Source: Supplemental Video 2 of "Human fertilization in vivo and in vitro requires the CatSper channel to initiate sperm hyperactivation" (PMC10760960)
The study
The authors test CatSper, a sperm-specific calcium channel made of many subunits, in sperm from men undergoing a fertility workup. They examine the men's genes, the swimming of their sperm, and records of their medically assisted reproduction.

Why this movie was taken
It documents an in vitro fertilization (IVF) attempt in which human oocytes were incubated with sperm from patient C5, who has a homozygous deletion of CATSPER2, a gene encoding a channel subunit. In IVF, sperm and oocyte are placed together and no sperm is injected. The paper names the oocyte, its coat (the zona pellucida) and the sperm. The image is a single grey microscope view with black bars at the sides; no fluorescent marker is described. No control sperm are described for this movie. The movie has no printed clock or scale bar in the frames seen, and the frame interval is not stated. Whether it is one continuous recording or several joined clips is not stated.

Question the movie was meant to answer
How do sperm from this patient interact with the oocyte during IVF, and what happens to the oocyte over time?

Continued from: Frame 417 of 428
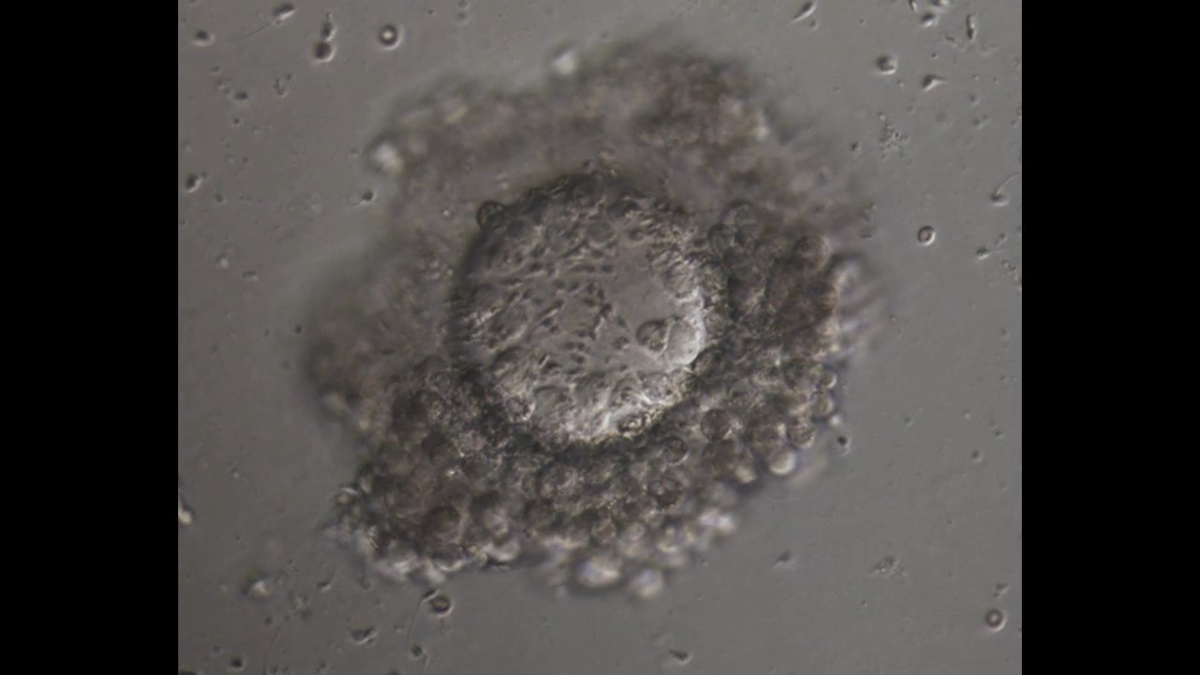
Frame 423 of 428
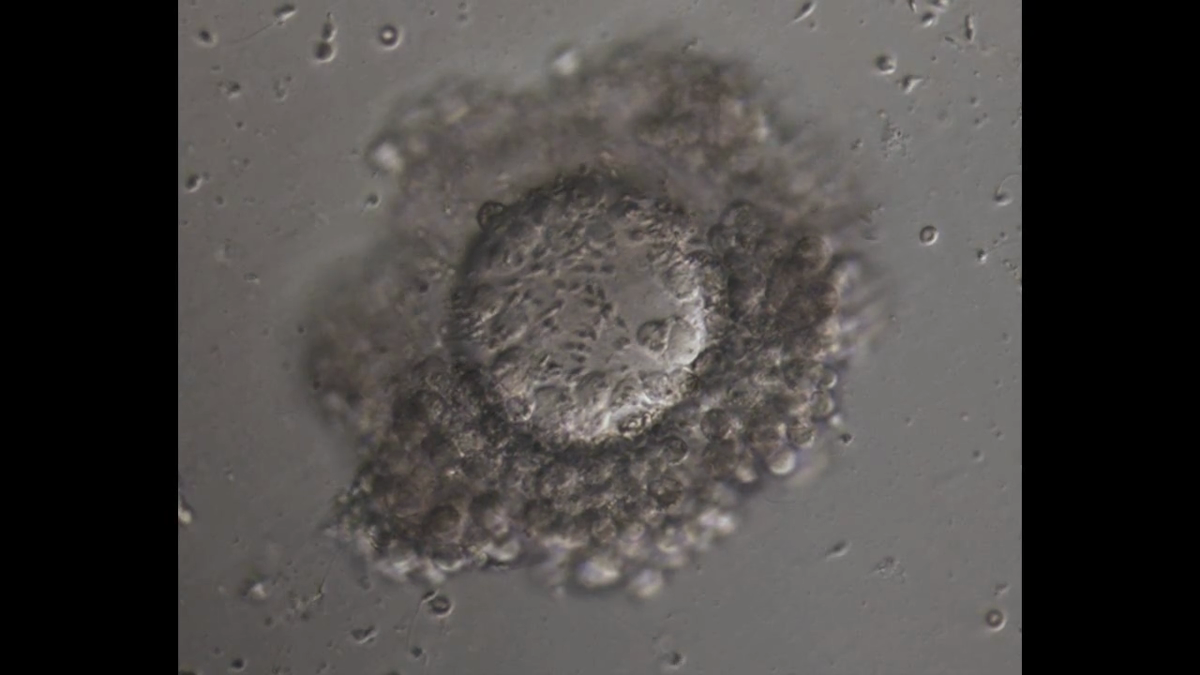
Some of the patient's sperm are swimming under their own power, while those on the zona stay put. The sperm that ran along the underside of the cumulus travels outward by about 20 µm, four to five head lengths, in only six frames. One beyond the upper right of the cumulus shifts the opposite way by about two head lengths and turns, yet loose round cells nearby barely move. A shared flow would not explain this. The slower sperm below the mass hardly moves over the same frames, so vigour differs between cells.

The zona-bound heads keep their clusters, neighbours and bare patch, with no visible progress inward, as expected over a stretch that is probably less than a second. Motility and binding without obvious penetration fit loss of CatSper-driven hyperactivation, but tail beating of the bound sperm is unresolved and there is no control for comparison. Small dark spots over the blurred cumulus come and go, so they are not arrivals. The cumulus stays compact, and this view still cannot show whether the oocyte is fertilized.

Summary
Fertilization requires sperm to pass the cumulus, bind the zona pellucida, bore through it and fuse with the oocyte. In other human sperm, progesterone opens CatSper, and the calcium that enters supports the forceful hyperactivated beating thought to drive zona crossing.

In frames 1–108, the oocyte is an even, granular sphere within its zona and compact cumulus-corona cells. One sperm below it swims away, while another creeps to the outermost cells with a nearly straight tail. From about frame 110, focus moves through the complex. Slender bodies sharpen at the zona by frame 202, across its face by 255, and as oval sperm heads by 309. They came into focus rather than arrived, so their binding was not witnessed.

Throughout, and most clearly from about 200, free sperm swim in different directions, the faster ones covering about one oocyte diameter in 30–55 frames. Some cross the zona's face (309–363), and one then leaves (363–417). Meanwhile dozens of bound sperm keep their places. The frame interval is not given, but at usual human sperm speeds the whole movie lasts well under a minute.

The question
The movie answers partly. Many of the patient's sperm are motile, reach the zona and stay there (255–423), so neither swimming nor binding is abolished. No sperm is seen crossing the zona. That fits failed penetration from loss of hyperactivation, but the movie cannot show it: human sperm filmed in IVF elsewhere reached the oocyte membrane on average 96 min after insemination (PMC3463667). Tail beating and depth of the bound heads are also unresolved, and without control sperm the cause remains an inference.

The oocyte's fate is not answered. It shows no definite change while its middle is in focus (1–150), with no pronuclei or certain polar body visible. Later frames view the zona's face, where fertilization cannot be judged, and the recording is probably too short for any change to appear.

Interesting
1. Bound sperm are patchy, with a nearly bare area beside remaining corona cells (309–423). At least one sperm glides over this area without stopping there, so access is not fully blocked; the zona may vary locally, or corona cells may have covered it earlier. The pattern is clear, the cause a guess. Removing corona cells before insemination and mapping bound sperm in three dimensions would test this.

2. Free sperm swim fast and fairly straight, while bound neighbours hardly move. Straight paths suggest progressive, non-hyperactivated swimming, but confidence is modest because images are sparse and there is no control. High-speed filming of free and zona-bound tails, in patient and control sperm, would show whether the bound ones still beat and how strongly.

3. Dozens of sperm stay bound. In mice, fertilization leads to ZP2 cleavage, which prevents further binding (PMC5293279), but human zonae from fertilized oocytes still bind sperm and instead resist penetration (PMC1712232). Persistent binding therefore says little about whether this oocyte was fertilized. Checking pronuclei, ZP2 cleavage and sperm in the perivitelline space would.

